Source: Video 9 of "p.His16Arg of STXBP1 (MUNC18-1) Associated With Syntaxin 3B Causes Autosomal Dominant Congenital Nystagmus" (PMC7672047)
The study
The authors study a variant of human STXBP1 (MUNC18-1), a protein involved in neurotransmitter release, found in a family with congenital nystagmus. They test human protein versions in C. elegans lacking the worm homolog, unc-18, using locomotion and drug assays.

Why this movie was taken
It belongs to the locomotion assay set (wild type, mutant and rescue strains). It should show one young adult unc-18(e81) worm, without a rescue transgene, on an agar (NGM) plate with a lawn of OP50 bacteria, after 10-15 min of adaptation. Single-panel greyscale view through a stereomicroscope; no fluorescent marker is shown. Recordings in this assay last 1 min. No clock or scale bar is visible.

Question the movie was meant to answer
How does a worm of this genotype move on the plate during the recording, and how far does it travel?

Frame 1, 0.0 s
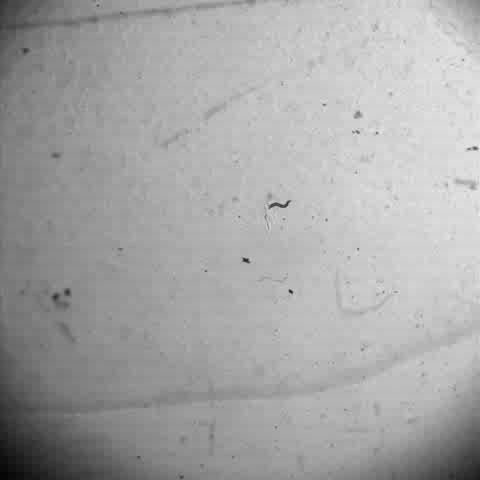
The system is the neuromuscular circuit that drives crawling in a single adult C. elegans, probably an unc-18(e81) mutant. In a normal worm, cholinergic motor neurons excite body-wall muscle on one side while GABAergic neurons relax the opposite side, and dorsal-ventral bends travel along the body and push against the agar. Each contraction depends on synaptic vesicles fusing at the motor terminals. UNC-18, the worm's MUNC18-1, binds syntaxin and helps the SNARE complex assemble so that vesicles can dock and fuse. Other work shows that losing it cuts acetylcholine release severely and leaves worms nearly paralysed, though muscle can still contract. With no human STXBP1 transgene to compensate, this animal should set the baseline that rescue strains are measured against.

At this moment the worm lies on the lawn in a shallow S, its alternating bends showing that opposing muscles hold different lengths along the body. That posture fits either a crawling wave or a held pose, so one frame cannot show whether the bends are propagating. A short furrow beside one end may be the worm's own recent track, which would mean some earlier movement, but a scratch in the agar is possible. Head and tail cannot be told apart yet.

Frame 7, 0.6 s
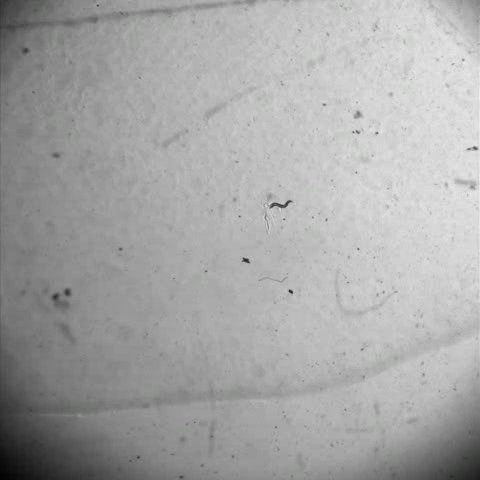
The motor circuit is producing slow movement, so the worm is not completely paralysed. Both ends shift the same way against stationary debris, by roughly a twentieth of a body length in about half a second, and the trailing end draws away from the furrow. The mid-body bends stay nearly fixed on the agar while the body slides through them, as expected when a contraction wave runs backward along the worm and its grooves stop it slipping sideways. The leading tip, straight before, now curls over, so muscle near that end is starting the next bend. That end is probably the head, although reversal cannot be excluded.

If this is unc-18(e81), some transmitter release must persist, perhaps through UNC-18-independent fusion, and still reaches muscle in a usable pattern. The shift is small and the early video is blocky, so a sustained speed cannot be judged yet. The furrow's position behind the worm modestly favours its being a track.

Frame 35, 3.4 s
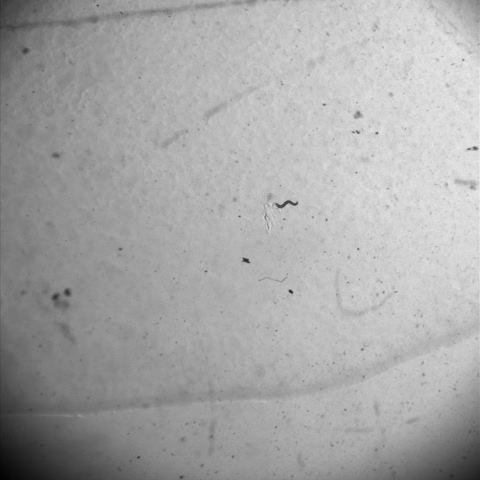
The motor circuit is now sustaining a coordinated crawl. The worm moves steadily in one direction, advancing about a quarter of its body length in 2.8 s with no visible pause or reversal. The two bends in its leading half stay almost in place on the agar as the body threads through them, so they now lie farther back along the worm. A new opposite bend has formed behind the leading tip while the rearmost bend has nearly run off the tail. That is about half an undulation cycle, roughly 0.2 per second.

Motor neurons must therefore still be alternating and passing excitation backward from segment to segment. If this is unc-18(e81), the remaining release probably slows the rhythm without destroying its pattern. Such steady crawling is better than the near-paralysis reported for this mutant, so the genotype needs caution. Persistent travel strengthens the case that the leading end is the head. Faint marks where the tail lay also support the furrow being a track.

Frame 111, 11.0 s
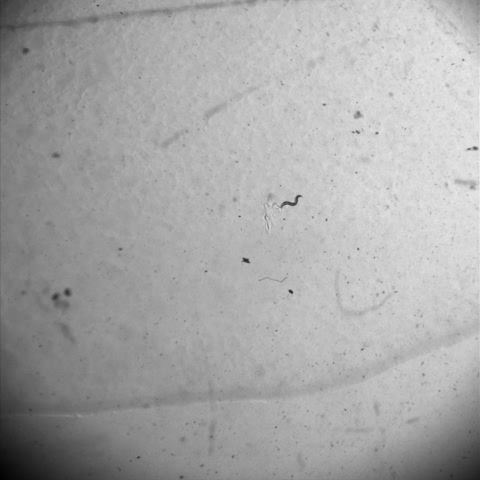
The motor circuit does not sustain the earlier run: the worm steers, slows nearly to a stop, then appears to back up slightly. Muscle near the probable head first tightens one bend, lifting the front of the body sharply off its previous heading by about 6 s, and the tip then curls the opposite way. The body threads forward until about 8.5 s. Both ends then slip back together, by roughly a tenth of a body length, with the bends keeping their places on the agar. Net advance is only about a quarter of a body length in 7.6 s, so the steady crawl noted earlier was a brief bout.

The circuit can still form the pattern but keeps it going poorly. In other worms, backing means a switch from B-type to A-type motor neurons. Weak transmitter release could explain the stalling if this is unc-18(e81), though normal worms also dwell and make short reversals on food. The tail now leaves a wavy groove where the body had lain, confirming that the nearest marks are its own track.

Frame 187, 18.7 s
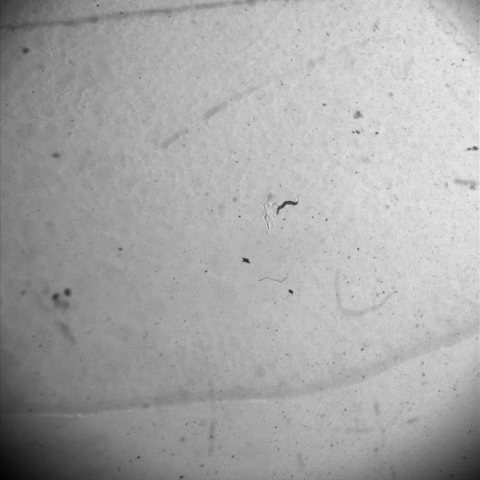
The motor circuit has settled into a sustained, slow reversal, so the slight slip seen at 11 s was its beginning. The worm withdraws from the groove its front end had carved, travelling about a third of a body length in 7.7 s, less than half the speed of the early forward run and slowing further toward the end. The mid-body bend stays almost fixed on the agar while the body slides back through it, so the bend now lies nearer the front. Contraction is therefore passing from tail to head, and muscle at the rear is bending the tail off the old track onto a new path.

Command interneurons such as AVA, driving A-type motor neurons, are probably in control. Normal reversals on food are usually faster and briefer, so weak transmitter release could explain the sluggish pace, though the movie cannot test this. Cancelling forward gain reduces net displacement. With both ends having led, head identity remains provisional.

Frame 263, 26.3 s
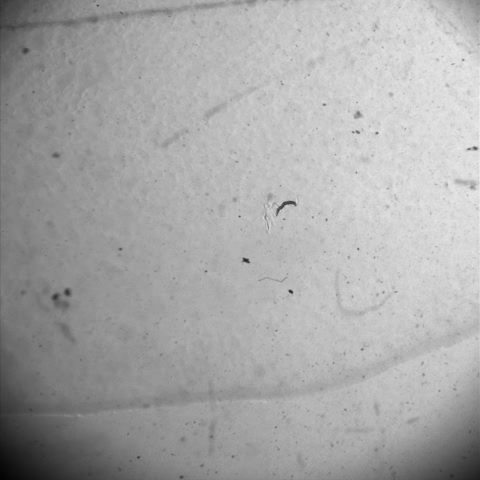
The motor circuit keeps sending bends from tail to head, but they no longer move the worm much. The body creeps back less than a tenth of a body length in 7.6 s, mostly early. The last bend on the opposite side runs out at the front by about 21.5 s. After that nearly all curvature lies on one side. The old mid-body arch shifts forward into the front of the body, while a second bend on the same side moves from near the tail to mid-body. These bends change position on the agar as well as along the worm, so the wave slips instead of pushing.

The front tip, which lay in its old groove at 18.7 s, therefore bends clear of it because a trunk bend reaches it, which says little about which end is the head. The finer taper of the rear end is better support for calling that end the tail.

Backward drive, probably through A-type motor neurons, seems to persist while alternation between the two sides fails. If this is unc-18(e81), release may now be too weak to bend the second side. A dwelling worm could also hold a one-sided posture, and which side is dorsal cannot be told.

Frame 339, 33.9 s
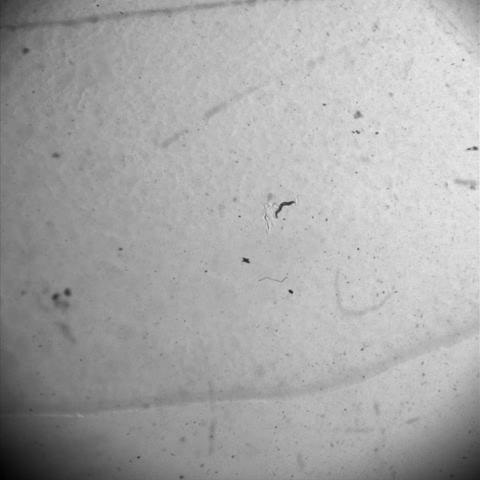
The motor circuit still launches backward bends, but travel nearly stops and the bends then freeze. Until about 31 s the hook at the probable head deepens as the bend that came up the trunk reaches it, and the hook then relaxes, leaving the front nearly straight. Behind it, another bend on the same side moves from the rear third to mid-body and halts there at about 32 s. A third, again on that side, forms at the tail by about 33 s and stays there. The worm creeps toward its tail by less than a tenth of a body length in 7.6 s.

Bends starting at the tail and passing forward fit A-type motor neurons, which can generate the backward rhythm themselves (PMC5780044), so the tail bend may be the start of another wave. The opposite side curves only faintly between bends, so there is little alternation to push against the agar. Muscle evidently still responds on at least one side. If this is unc-18(e81), sparse release probably gives bends too weak or too one-sided to drive crawling, though dwelling on food remains possible.

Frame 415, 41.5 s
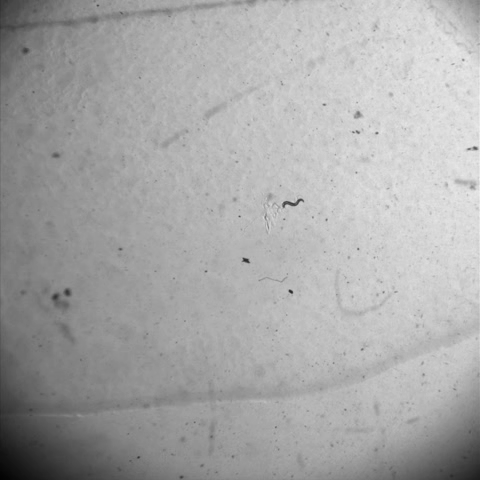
The motor circuit breaks the stall and restarts a coordinated forward crawl. The worm hardly shifts until about 36.4 s, then advances roughly 0.4 of a body length by 41.5 s, a pace similar to the first run. The probable head bends one way, hooks the other way by 40.2 s and starts to turn again. Meanwhile the arch behind it stays nearly fixed on the agar and ends up in the rear half, so contraction is again travelling from head to tail. The tail bend seen at 33.9 s did not become another backward wave as I suggested; the tail was drawn forward out of it, leaving a fresh groove.

Control has probably passed from A-type back to B-type motor neurons. This end leading again strengthens its identification as the head. If this is unc-18(e81), the remaining transmitter release can still support a full rhythm, so the stall was not exhausted or unresponsive muscle. This bout largely recovers the ground lost in reversing, adding more to path length than to net displacement.

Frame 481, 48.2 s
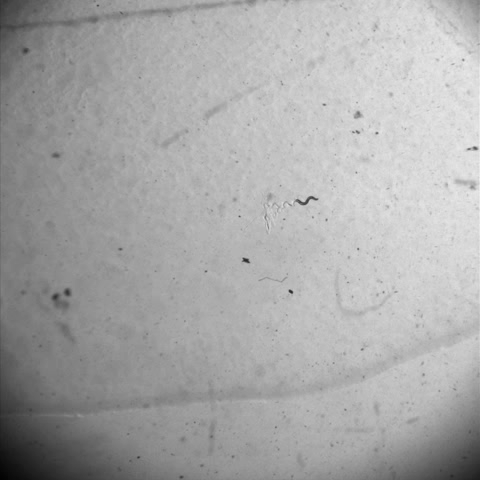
The motor circuit keeps the forward run going without a pause or reversal, carrying the worm about half a body length in 6.7 s, close to its pace just after the restart. The leading end stays bent one way at first, swings strongly to the other side by about 45 s, then curls back. That is about one full head cycle, roughly 0.2 per second. The tail advances throughout and leaves a regular wavy groove, so each bend made at the front is passed down the trunk and followed by the rear.

Forward drive, probably through B-type motor neurons, can therefore hold for over 10 s, longer than the first bout. Both sides of the body again bend about equally, so alternation has returned along with travel. Wild-type worms make about 30 body bends per minute on agar without food (PMC8614121), so this rhythm is slow and points to reduced drive during an otherwise patterned crawl. If this is unc-18(e81), residual release seems sufficient for patterned crawling, though the genotype still needs caution. The worm is now leaving its cluster of old tracks, so this run adds real net displacement.

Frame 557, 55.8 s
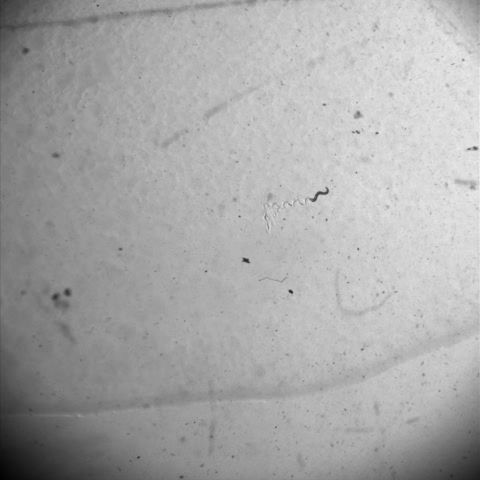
The motor circuit holds its forward run for nearly 20 s and adds a gradual turn. The worm advances roughly 0.6 of a body length in 7.6 s, slowing briefly at 53-54 s but without a stall or reversal. Muscle at the head pulls it sharply to one side by 50.7 s, swings it back across by 52-53 s, then tightens on the first side again by 55.8 s. That is about 0.2 cycles per second, similar to the first bout. Swings toward that side look deeper, and the heading has rotated perhaps 20 degrees, as expected if head motor neurons bias each cycle and the trunk follows. The fresh groove keeps its regular waves.

The long run shows that rhythm generation and neuromuscular coupling can persist, so low travel in this recording owes much to the earlier stall and reversal as well as slow crawling. If this is unc-18(e81), residual release supports more movement than near-paralysis would predict; the genotype remains uncertain. Net displacement since the start is still only about 1.6 body lengths.

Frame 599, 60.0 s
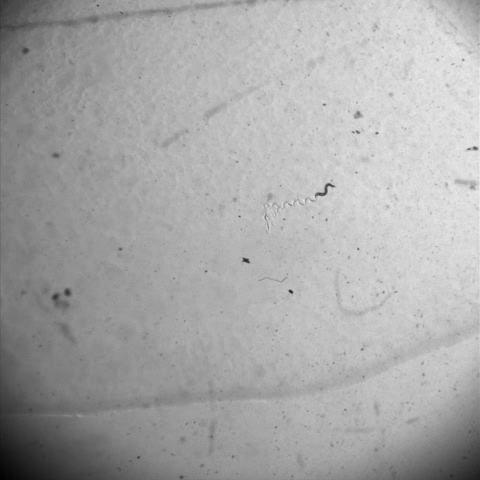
The motor circuit carries the forward run past 20 s, then appears to slow sharply just before the recording ends. The worm advances about a quarter of a body length, mostly before 58 s, and has almost stopped by 59 s. Head muscle first releases the tight curl, straightening the tip by about 57 s, and then bends it to the opposite side, where it stays. The former head bend keeps its place on the agar and now lies mid-body, so the trunk still follows the head. Whether this slowing is another stall or a short lull cannot be known.

Over the minute, net displacement is about 1.8 body lengths, nearly all from the final run. Three companion adults in the same assay, also without strain labels, each travel roughly 9 to 16 body lengths in their minute. Reduced acetylcholine release in unc-18(e81) would probably give slow, intermittent crawling like this. An unc-18 null was immobile for most of a similar assay without food (PMC8614121), so over 20 s of organised crawling is somewhat mild, and one worm cannot confirm its genotype.

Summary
Crawling in C. elegans depends on motor neurons releasing acetylcholine and GABA onto opposing body-wall muscles, so that bends travel along the body and push against the agar. UNC-18 supports the vesicle fusion behind that release. This animal, probably unc-18(e81), was slow. It crawled forward from 0 to about 8.5 s, threading its body through bends fixed on the agar. It then reversed slowly, and the reversal faded by 26.3 s. From about 21 s nearly all curvature lay on one side. Weak same-side bends still crept from tail to head until about 32 s, slipping over the agar with little travel. The pose then froze until about 36.4 s. A forward run lasting more than 20 s restored alternation between the two sides, left a regular wavy groove and turned gradually, before slowing sharply after 58 s. The circuit could therefore generate and propagate the rhythm, but expressed it in bouts. The command and motor neurons behind each switch are inferred from other work, not seen here.

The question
The worm moves by slow, intermittent undulation, with one long reversal and a stall. Net displacement from 0.0 to 60.0 s is about 1.8 body lengths, measured along the curved body. Path length is about 3, because the worm first advanced nearly 0.7, then lost about 0.5 in reverse by 34 s. Nearly all net travel comes after 36.4 s, at about 0.08 body length per second.

Three companion recordings show worms covering roughly 9 to 16 body lengths in a minute, so this animal travels several-fold less. The movie answers clearly for this individual in relative units, but only partly for the genotype: there is no scale bar, no strain label here or in the companions, and one worm cannot represent a strain.

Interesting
1. Forward bends are well formed on both sides while travel comes in bouts. Reduced release may impair starting or sustaining runs more than patterning them. Residual release could depend on the paralogue UNCP-18, which can partly rescue unc-18 nulls when overexpressed (PMC10697816). The forward pattern is clear; the cause is uncertain, since normal dwelling can also interrupt travel. Compare bout lengths and wave speed in blinded wild-type, mutant and rescue worms, and in unc-18 worms with altered UNCP-18 levels, on and off food.

2. In the fading reversal, bends still travel from tail to head but only on one side, and they slip. Weak thrust may therefore come from lost dorsal-ventral alternation more than from failed propagation. Confidence is moderate for the behaviour, as the worm is only a few pixels wide, and low for the mechanism. Image calcium in AVA, A-type neurons and both dorsal and ventral muscle, and test optogenetic AVA activation.

3. At 0.0 s, visible tracks form a small cluster, about one to one and a half body lengths long, with no long track leading away. At least two companions show a similar cluster with a long track leaving it. The worm had probably stayed local during adaptation, making the final run atypical. Confidence is low to moderate, because older tracks may fade. Record continuously from transfer.

